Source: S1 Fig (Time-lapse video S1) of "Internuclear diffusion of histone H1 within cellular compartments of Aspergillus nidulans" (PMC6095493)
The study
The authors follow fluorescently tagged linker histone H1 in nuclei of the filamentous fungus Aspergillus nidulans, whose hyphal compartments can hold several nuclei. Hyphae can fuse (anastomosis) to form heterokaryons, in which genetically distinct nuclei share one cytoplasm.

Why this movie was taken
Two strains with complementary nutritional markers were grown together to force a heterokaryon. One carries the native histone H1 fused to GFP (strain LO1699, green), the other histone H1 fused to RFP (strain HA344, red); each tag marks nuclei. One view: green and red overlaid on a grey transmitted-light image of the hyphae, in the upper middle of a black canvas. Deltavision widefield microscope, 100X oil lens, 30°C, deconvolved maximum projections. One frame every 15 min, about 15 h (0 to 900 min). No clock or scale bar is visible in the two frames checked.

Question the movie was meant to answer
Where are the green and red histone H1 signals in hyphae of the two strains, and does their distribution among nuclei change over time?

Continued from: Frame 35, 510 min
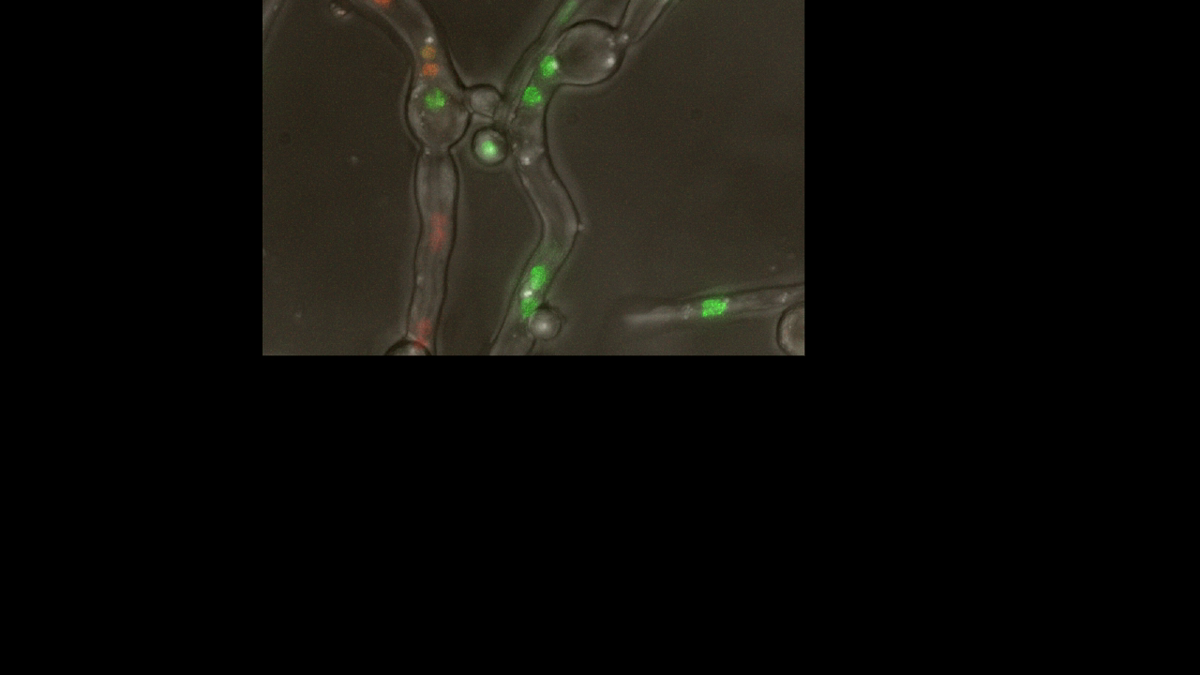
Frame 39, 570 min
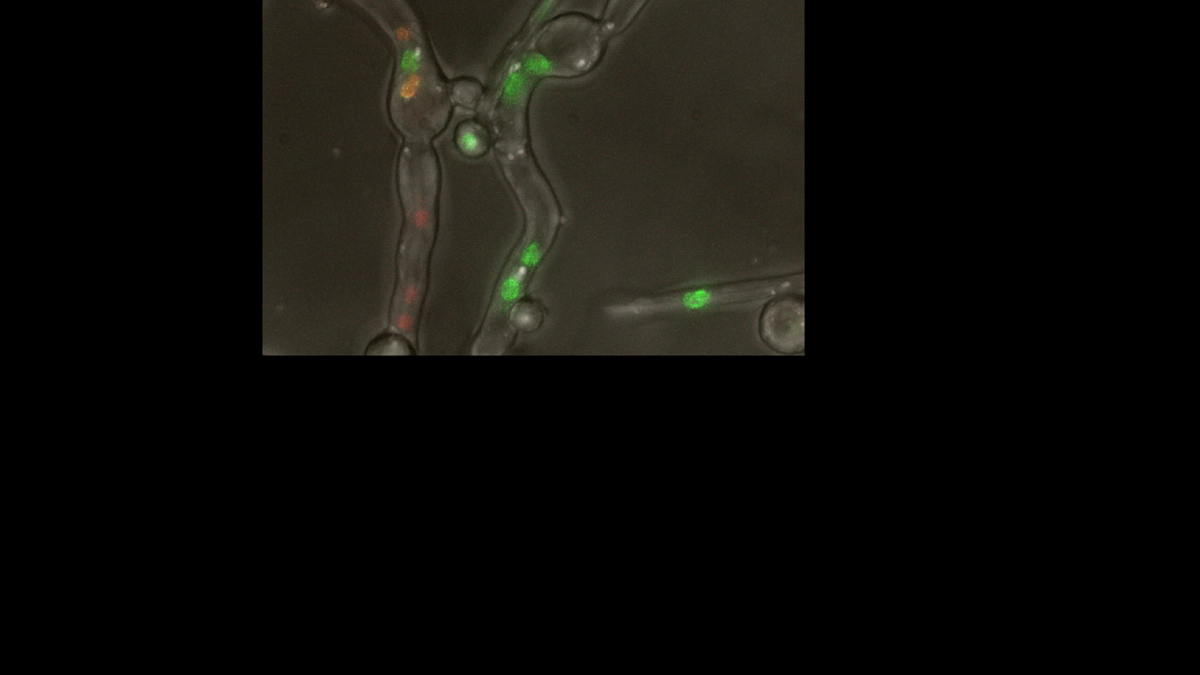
The mixed compartment again lets unlike nuclei pass one another. The H1-GFP nucleus climbs out of the swelling into the two mixed nuclei by 525 min, and by 555 min it lies between them, so it and one mixed nucleus have exchanged places. At 570 min all three are apart. The lower mixed nucleus is now the yellower, with GFP about half its RFP, and the upper the redder, at about a third: the reverse of 510 min but nearly the same two balances. Probably the mixed pair swapped places while crowded; alternatively, the redder one imported H1-GFP. The lower one is also larger and elongated, so two overlapping nuclei cannot be excluded. The GFP nucleus still carries only faint RFP, and its partner remains missing.

Beyond the septum, the stretched RFP body resolves into two nuclei. This matches the three counted earlier, so no division is needed, and all stay RFP-only. In the donor, the pair past the septum spreads and regroups with its granule; the bridge stays empty.

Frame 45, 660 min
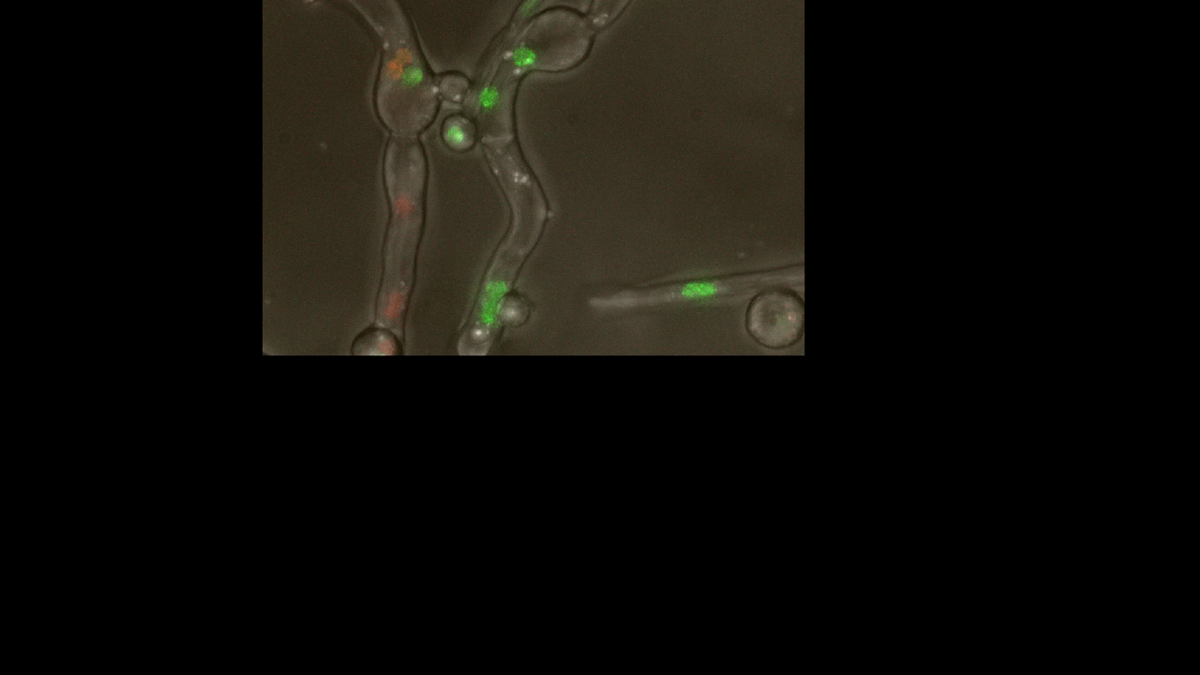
The mixed compartment keeps shuffling its nuclei, and the two mixed ones keep different H1 balances as they do so. The H1-GFP nucleus starts between them, overlaps the lower one at 600 min and lies below both by 615 min. At 585 min, clear of contact, the lower mixed nucleus is still the more GFP-rich, with GFP about half its RFP against a third in the upper. It is by then ordinary in size, so its large outline at 570 min was transient, but its yellower balance was not; this supports the swap of places I suspected over new import. By 645 min the redder one has passed the GFP nucleus and lies lowest, the yellower one is again uppermost, and all three cluster at the mouth of the swelling at 660 min. The GFP nucleus looks paler but touches the mixed nuclei, and its RFP stays faint. Its partner remains missing.

Beyond the septum, RFP nuclei bunch, and one probably reaches the spore-like body at the far end; none gains GFP. Donor nuclei shuttle on either side of their septum without crossing it, and the bridge stays empty. A second thin hypha, with its tip in view, holds an elongated H1-GFP body nearly in place. It looks two-lobed at 630 min, so it may be two touching nuclei.

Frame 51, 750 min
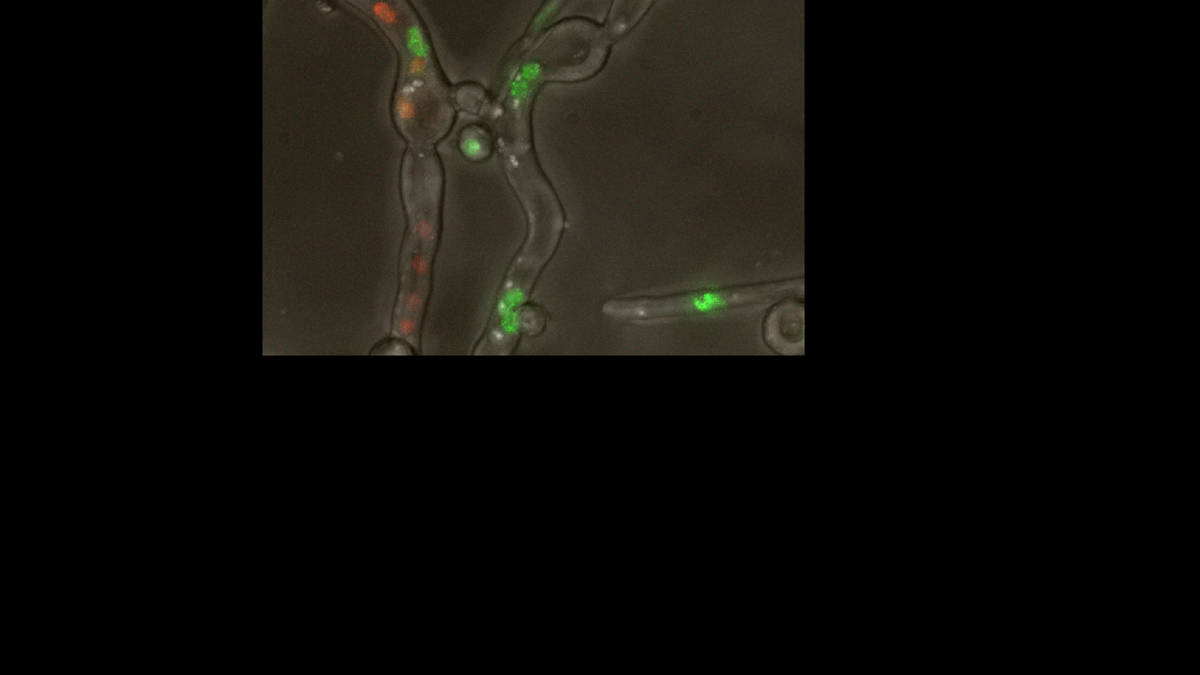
The mixed compartment regains a redder H1-RFP nucleus from farther up the tube, giving a fresh comparison within one cytoplasm. By 735 min it accompanies an H1-GFP nucleus above two mixed nuclei, and by 750 min it has exchanged places with the GFP nucleus. Its GFP is only about a sixth of its RFP, against a third and a half in the mixed pair, so H1 sharing remains uneven, although its recent whereabouts and exact identity are unknown. At 720 min a second, paler GFP body appears at the swelling wall behind a bright granule, without RFP. Granules elsewhere carry no GFP, so it is probably the missing partner partly out of focus. Only one GFP nucleus is clear at 735 min, far up the tube, so one nucleus travelled quickly or the other took its place. It still carries only faint RFP.

Beyond the septum, nuclei bunch, then spread into four RFP-only nuclei, so my count of three was too low. The fourth probably emerged from overlap or the spore-like body, as no division is visible.

In the donor, granules gather on both sides of the septum, perhaps passing its pore, while nuclei shuttle without crossing. The bridge stays empty. In the second thin hypha, the H1-GFP body looks two-lobed again at 690 min, then shortens and brightens by 750 min.

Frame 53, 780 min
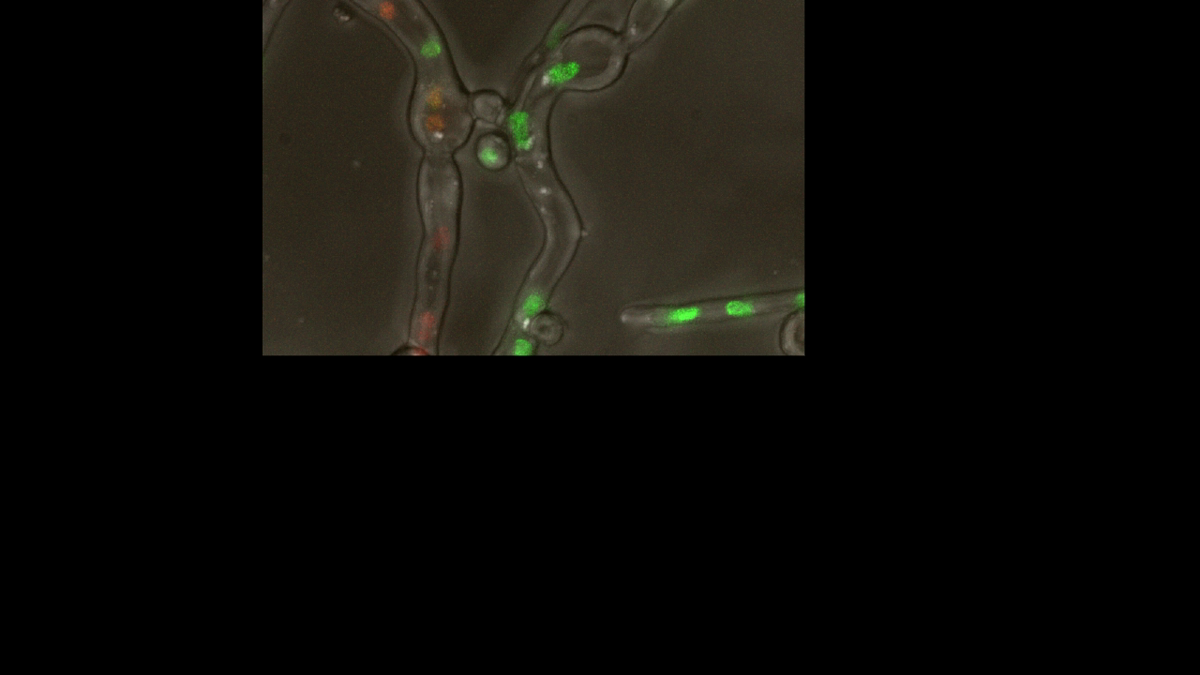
The second thin hypha resolves its single H1-GFP body into two nuclei. At 765 min two small, touching bodies lie nearer the tip, and by 780 min two bodies stand apart, the front one long and probably moving or still overlapping another. A division is possible, but two nuclei already lying together explain it as well: the body had been about half as long again as a single nucleus and looked two-lobed before. The pair also holds more H1-GFP signal than the body did, which division alone would not add, though focus could. Another nucleus at the edge of view means a newcomer cannot be excluded either.

The mixed compartment shows no matching division. Its lower mixed nucleus rises to meet its partner and the H1-GFP nucleus, then both mixed nuclei drop into the swelling while the GFP nucleus stays in the tube. They keep their orange tint after contact, and the GFP nucleus carries only faint RFP.

In the donor, the pair in the swelling separates; one nucleus travels with a granule to beside the bridge but does not enter. Beyond the recipient's septum, RFP-only nuclei bunch, and RFP appears in the spore-like body, supporting its connection to that compartment.

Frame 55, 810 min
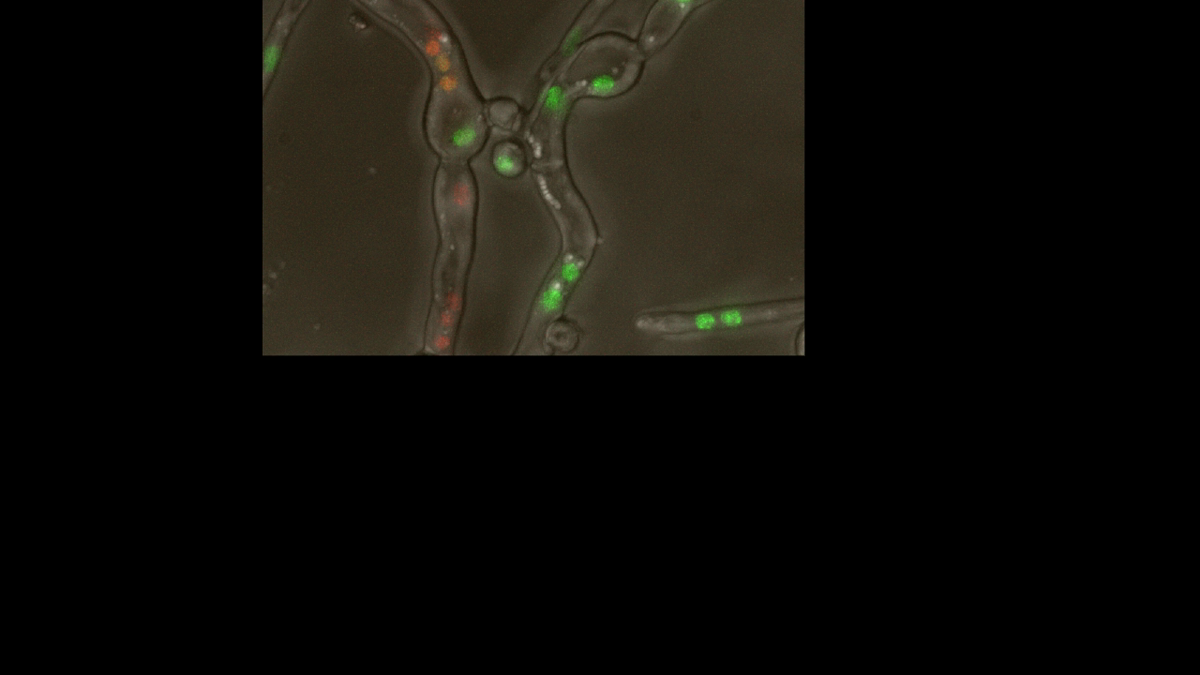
The mixed compartment turns its order around in half an hour without evening out H1. At 795 min the H1-GFP nucleus sits between the two mixed nuclei, and by 810 min it lies alone in the swelling with both above it. They join the redder H1-RFP nucleus, and a dim RFP body behind it may be a fourth. Side by side, these nuclei keep graded balances, with GFP about a fifth, half and two-fifths of their RFP. The isolated GFP nucleus has RFP about a tenth of its GFP, still absent from donor nuclei.

Past the septum, an RFP nucleus moves close to the septum while the GFP nucleus waits on the other side. It gains no visible GFP, so proximity alone is not enough.

In the donor, refractile granules, possibly lipid droplets, line up on both sides of the septum, perhaps along a shared track; passage through its pore is not visible. The bridge stays empty.

In the second thin hypha, the two GFP nuclei touch again at 795 min, at a length close to the single body seen before, then separate by 810 min. That strengthens the reading that two nuclei had been lying together, and a division stays unproven.

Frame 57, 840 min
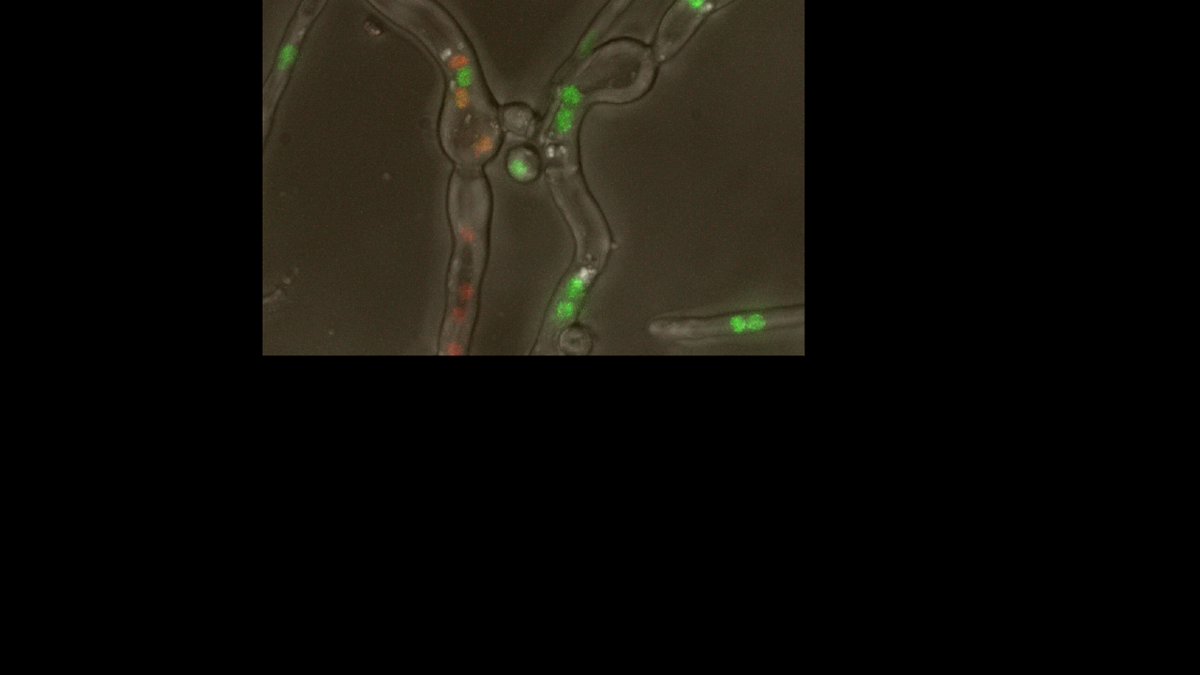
The mixed compartment reverses its nuclear order again, and the H1 differences survive another close contact. The H1-GFP nucleus climbs out of the swelling, overlaps the two mixed nuclei at its mouth by 825 min, and by 840 min lies above both, next to the redder nucleus, while one mixed nucleus has dropped into the swelling. The yellow patches during crowding were therefore mostly overlap: once apart, the mixed nuclei are orange again and the GFP nucleus carries only faint RFP. Opposite movements again fit motors pulling individual nuclei. The dim fourth RFP body is no longer seen, so it remains unconfirmed.

Beyond the septum, the nearest RFP nucleus retreats and all four stay RFP-only, so its approach brought no visible exchange.

In the donor, both nuclei gather in the neck, leaving the swelling empty; the bridge stays empty. The granule chains disperse by 840 min, so any shared track was used only briefly. In the second thin hypha, the paired GFP nuclei merge in outline, then touch, while backing away from the tip.

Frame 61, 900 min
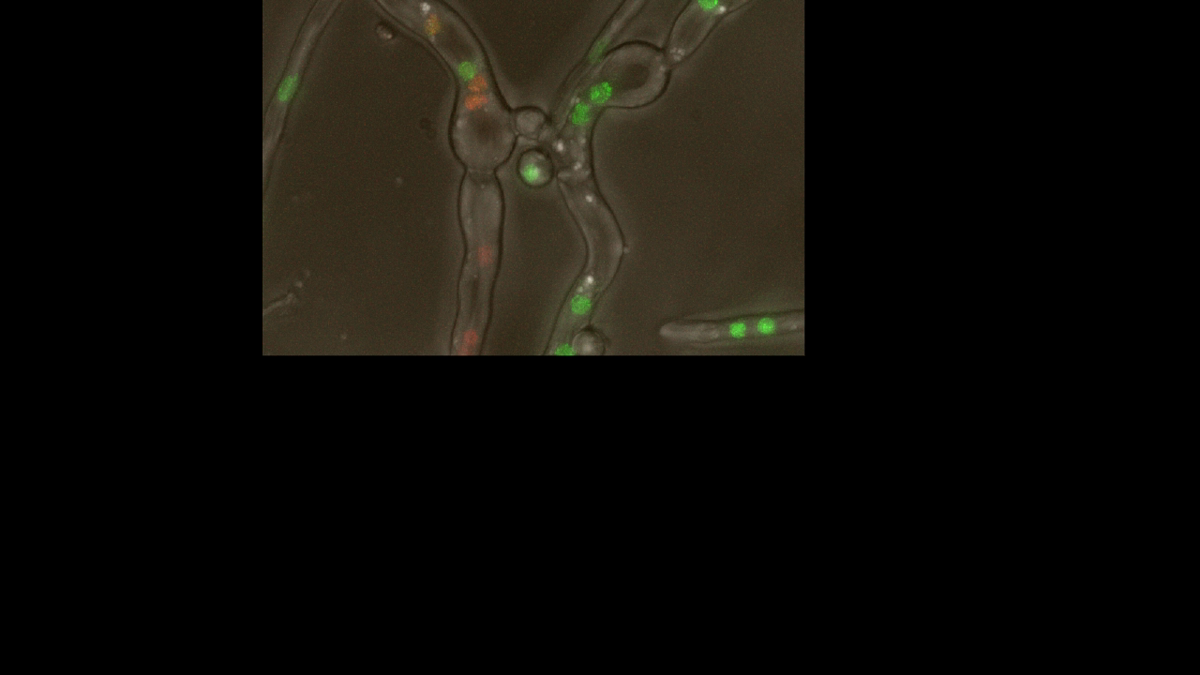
The mixed compartment brings a nucleus to the bridge again, deeper into its mouth than the earlier visitors, then pulls it back. By 855 min one mixed nucleus lies at the bridge mouth while the other has apparently passed both the GFP and RFP-rich nuclei. By 870 min the mouth is empty and no nucleus has appeared in the bridge's round body, so passage remains unproven; projection could also make a nucleus near the wall seem to enter.

At the end, the most GFP-rich mixed nucleus lies far up the tube, clear of any neighbour, with GFP about three-fifths of its RFP. The two below the GFP nucleus look alike by eye but still differ, at about 0.3 and 0.2. The GFP nucleus carries RFP at about a tenth to a seventh of its GFP when apart from the others, while donor nuclei across the bridge still show none. Over 15 h, sharing therefore looks two-way but unequal and confined to one compartment, which argues against H1 passing through this bridge.

Beyond the septum, nuclei remain RFP-only as some leave view. Donor nuclei return toward their swelling while granules travel separately from nuclei, weakening the linked transport I suggested. The second thin hypha's pair separates clearly; whether it arose by division remains open.

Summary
In the compartment above the septum, nuclei of both strains appear to share one cytoplasm while differing in H1 content. At 0 min, two H1-GFP nuclei sit behind a file of H1-RFP nuclei, some already slightly mixed. The file drifts together until about 210 min. Its members then move independently and repeatedly pass each other and the clear GFP nucleus (480–600 and 795–840 min). Opposite movements in one tube suggest that motors pull individual nuclei; in *A. nidulans*, dynein is required to distribute nuclei along hyphae (PMC6065395). The GFP partner is not resolved from 465 min, though a pale GFP body at 720 min is probably its return.

H1-GFP roughly doubles in the RFP nucleus nearest the GFP pair by 270 min. Mixed nuclei then keep recognisably different balances through crowding and swaps. Beyond the septum, nuclei remain RFP-only. No nucleus is seen crossing the bridge and donor nuclei stay RFP-free, so when and where fusion occurred is unknown. No division is proven: a GFP body in the second thin hypha resolves into two nuclei at 765 min, but it may have been two touching nuclei.

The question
H1 tags start mostly in separate nuclei and become partly shared, but only within the mixed compartment. In the nearest RFP nucleus, GFP rises from about 0.2 to 0.4 of RFP between 0 and 270 min, with little change in RFP, so this is import and not just bleaching. Later ratios reach 0.5–0.6 in the most GFP-rich nucleus, about 0.3 in the next and 0.2 in a redder one; much of that late rise reflects fading RFP. GFP nuclei carry faint RFP, from about 0.05 of GFP at first to about 0.1 by 225–270 min and slightly more late on, while GFP nuclei in the donor and second thin hypha stay at zero.

These ratios come from display-scaled, maximum-projected images, so they are relative, and focus and swapped identities limit single-nucleus tracks. Mixing began before filming, so its onset is missed. The movie supports slow H1 exchange through shared cytoplasm without excluding earlier nuclear fusion or recombination.

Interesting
1. Nuclei in one compartment keep graded GFP balances for hours (about 0.2, 0.3 and 0.5 at 750 min). They may differ in H1 import, turnover or time since arrival. I am fairly sure of the difference, unsure of its cause. Photoconverting H1 in one nucleus, then following its neighbours alongside a cell-cycle marker, would test this.

2. H1 exchange stops at the septum and at the bridge: RFP nuclei beyond the septum gain no visible GFP for 15 h, even when one approaches it (810 min), and donor nuclei gain no RFP. Septal pores can be plugged by Woronin bodies, which may also open and close them dynamically (PMC9882315), or too little free H1 may pass. I am fairly sure of the pattern, not the barrier. Photoconverting a freely diffusing protein and H1 on one side, with and without Woronin bodies, would separate these.

3. Sharing is two-way but unequal: RFP nuclei gain much more GFP than GFP nuclei gain RFP. Unequal expression, RFP maturation or the number of nuclei supplying each tag could explain it. I am fairly confident that the faint RFP is real, less so of its size. Swapping the tags between strains and quantifying both channels, corrected for bleaching, would test it.

